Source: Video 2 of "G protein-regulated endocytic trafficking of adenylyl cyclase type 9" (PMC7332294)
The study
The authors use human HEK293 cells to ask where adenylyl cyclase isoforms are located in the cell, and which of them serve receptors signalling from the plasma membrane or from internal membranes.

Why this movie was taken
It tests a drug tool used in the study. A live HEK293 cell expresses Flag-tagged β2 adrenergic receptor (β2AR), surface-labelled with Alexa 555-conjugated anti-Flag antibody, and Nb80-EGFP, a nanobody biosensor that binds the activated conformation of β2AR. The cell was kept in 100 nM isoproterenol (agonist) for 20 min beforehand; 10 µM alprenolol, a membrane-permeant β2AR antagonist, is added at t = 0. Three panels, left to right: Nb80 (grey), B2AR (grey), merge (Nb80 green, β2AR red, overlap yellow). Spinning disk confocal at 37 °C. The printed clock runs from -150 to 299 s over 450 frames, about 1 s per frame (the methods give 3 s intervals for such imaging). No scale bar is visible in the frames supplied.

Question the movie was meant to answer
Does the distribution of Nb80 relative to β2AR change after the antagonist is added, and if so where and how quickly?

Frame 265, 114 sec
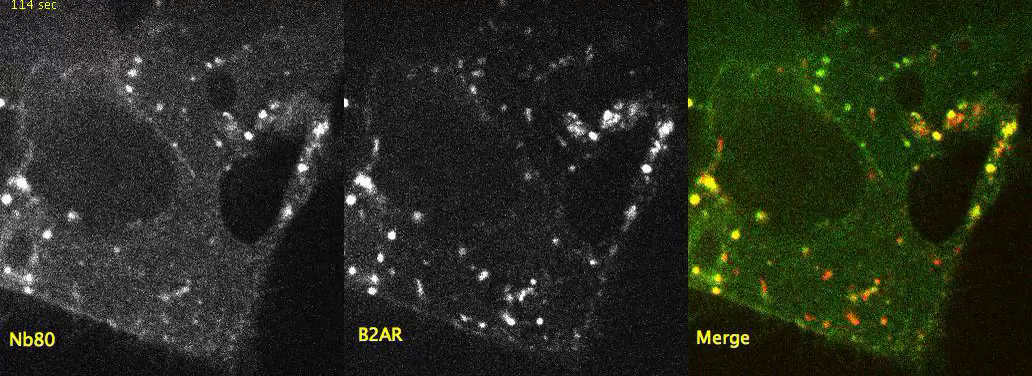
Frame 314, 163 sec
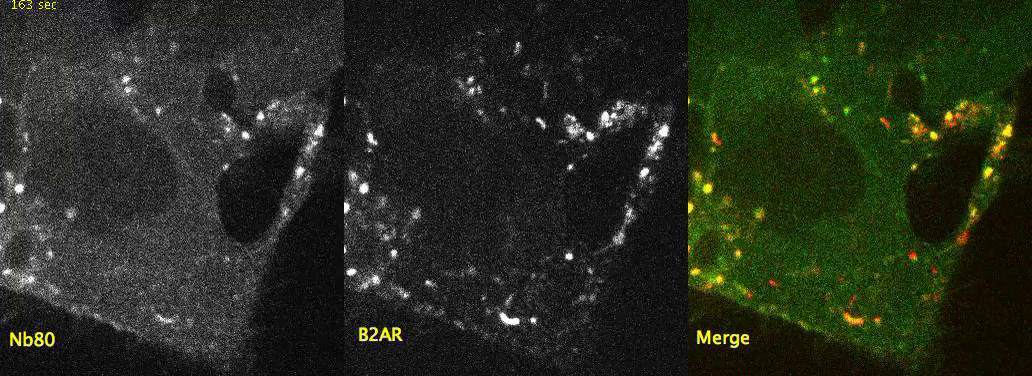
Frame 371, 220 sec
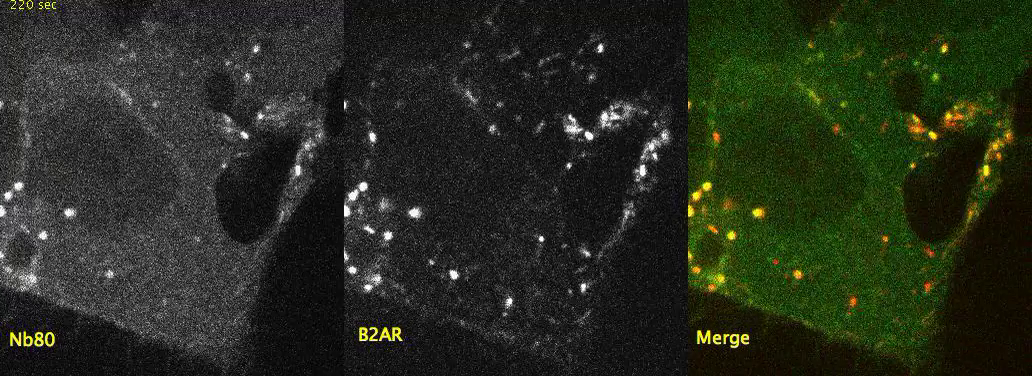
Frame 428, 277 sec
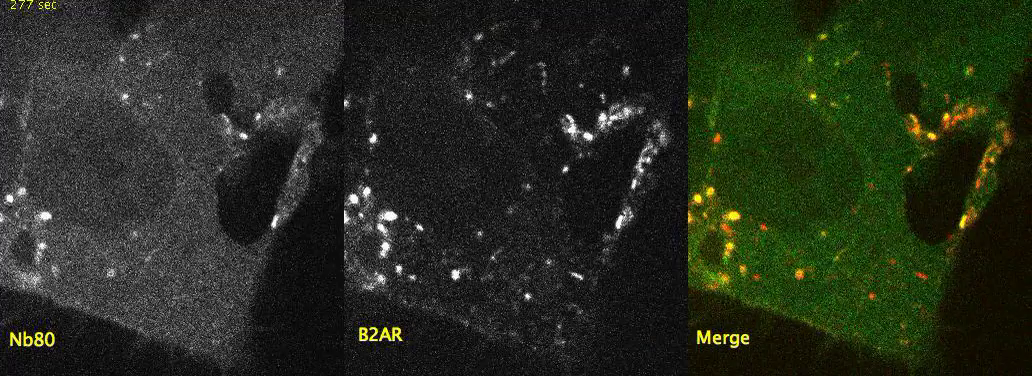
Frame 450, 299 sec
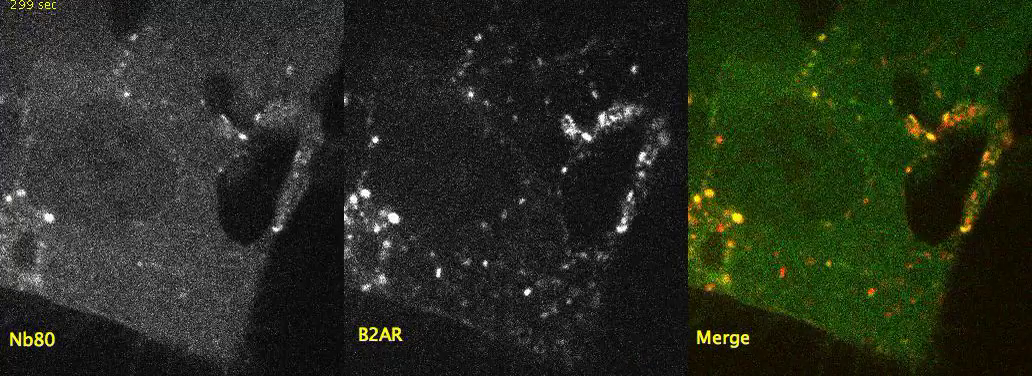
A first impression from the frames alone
A few large endosomes keep active-state β2AR for minutes after a membrane-permeant antagonist, while smaller carriers lose it. Frames: after about 114 s, lower-cytoplasm β2AR spots and rods become nearly Nb80-free. Two or three large left endosomes stay bright in both channels to 299 s, including the one that drifts in from below the nucleus. The notes measured that one at about 0.9 at 122 s and 0.77 at the end, against 0.66 to 0.26 for lower-cytoplasm spots. Knowledge: alprenolol is a permeant weak base, and Nb80 stabilises the agonist-bound receptor. Inference: the difference could come from dense receptor favouring rebinding, slow agonist release from Nb80-clamped receptor, pH-dependent drug or agonist trapping in the lumen, or a distinct endosome type. Display saturation could hide partial loss.

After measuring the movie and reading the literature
Bright endosomes also lose signal, only slowly
After a cell-permeant blocker is added, every long-followed bright endosome (26 of 26 tracks, one movie) loses active-receptor signal, so large endosomes do not resist the drug; lower-cytoplasm carriers end darker mainly because they started darker, although a real regional difference in speed is not excluded.

Not testable first: there is one alprenolol movie, only compressed 8-bit frames, and just seven Nb80-rich lower-cytoplasm tracks, so whether the same endosomes reverse at different rates in different places cannot be settled.

Alprenolol should switch off beta2AR inside cells as well as at the surface. The first reader proposed that a few large endosomes keep active receptor, reported by Nb80, while small carriers lose it. The late contrast is there: unsaturated-pixel Nb80/B2AR ratios end at 0.52 left, 0.62 in the right strip and 0.20 in the lower cytoplasm. A simulation with clipping and noise shows the measure works.

The bright endosomes are not spared. After drug onset, 26 of 26 long tracks that start Nb80-rich fall, 9 of 9 of them in the left group, against 21 of 33 before onset. The endosome drifting in from under the nucleus falls from 0.86 to 0.49. Size bins within the left zone keep 0.51-0.66 and within the lower zone 0.53-0.60; the largest bin keeps 0.60 in both. Brightness does not predict slope (p=0.33, n=60). An earlier statement of mine that large lower blobs lose more was a pooling effect and is withdrawn.

The lower carriers started darker: 45% had ratios below 0.4 at clock 20-80, against 4% on the left, and their Nb80-rich share was already falling before drug. Scaling that start by the left group's 0.58 roughly gives the end.

Evidence against: overall zone retention still differs, 0.58 v 0.45; subtracting an assumed Nb80-free floor widens this to 0.50-0.53 v 0.17-0.29. Slopes, -0.0027 v -0.0040 per frame, do not separate (p=0.13), but seven tracks cannot show equality. I therefore leave 35% for a regional rate difference. Part of the left patch may be another cell. In the CGP12177 movie large endosomes hold 1.03 to 1.00, small spots do not, so bleaching is argued against only for large ones.

Free Nb80 rises from clock 80 (77-83). Methods state 3 s intervals for 20 min, so the clock may count frames and true times be threefold longer. Either way loss is gradual, where the paper says 'rapidly' and shows 20 min stills; figure supplement 1 has no imaging. Cause is untested; Nb80 hindering ligand exchange in vitro is the likely, known reason.

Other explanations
1. Real regional rate difference, lower carriers reversing faster (about 35%). For: zone retention intervals barely separate (0.55-0.62 v 0.38-0.56), pooled >=50 px decay 0.0058 v 0.0029 per frame (composition-sensitive), and the floor-subtracted gap. Against: same retained fraction in the matched >=90 px bin, 0.60 v 0.60; track slopes p=0.13; lower ratio already falling before drug.
2. Size or density protects (about 7%). For: largest lower blobs end at 0.40 v 0.15-0.22. Against: similar retained fractions across size bins and no brightness trend.
3. Display saturation alone (about 5%). Against: contrast survives on unsaturated pixels, and the estimator works in simulation.
4. Left patch or strip is a neighbouring cell with other Nb80:receptor levels (about 25% as contributor, overlapping the above). For: sharply bounded patch. Against: one track enters it from under the nucleus; late cytosol 66 v 63. Unresolved.
5. Luminal pH or a distinct endosome type: no marker here, untested.
6. Bleaching: argued against for large endosomes only.

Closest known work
Nearest opened: PMC5702553. Same: Nb80 on beta2AR closes the binding site, slowing dihydroalprenolol association; agonist and Nb80 hold each other. Differs: purified receptor, no endosomes or cells. Left as new: a lagged, slow, partial loss of Nb80 seen in one cell movie, expected from that work. 
PMC7332294 (source, opened): same reversal, end-point stills only. 
PMC12132277 (opened): alprenolol reverses Gs redistribution in Flag-beta2AR HEK293 cells over 30 min; different probe, no single endosomes. 
PMC5732320, PMC3924264 (search openings only): endosome classes for different GPCRs, no antagonist reversal seen there. 
Irannejad 2013 was not available, so its Nb80 reversal kinetics are unchecked.

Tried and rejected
Withdrawn: 'large lower blobs lose more', a pooling effect. Fits treated as seconds: now frames/clock units, because Methods say 3 s. Brightness-matched blobs (60-100 grey) still differ by zone, left 0.45 v lower 0.26 late. Channel offset <=0.4 px and repeated frames rejected as causes. Core-averaged ratios of saturated spots are compressive. Cell-boundary projections inconclusive. Plasma-membrane line trace noisy with decline before onset, not used. Nucleus onset fit is unreliable (tau 845). Lower tracks starting <=0.45: 4 of 12 fall, so these show no measurable reversal.

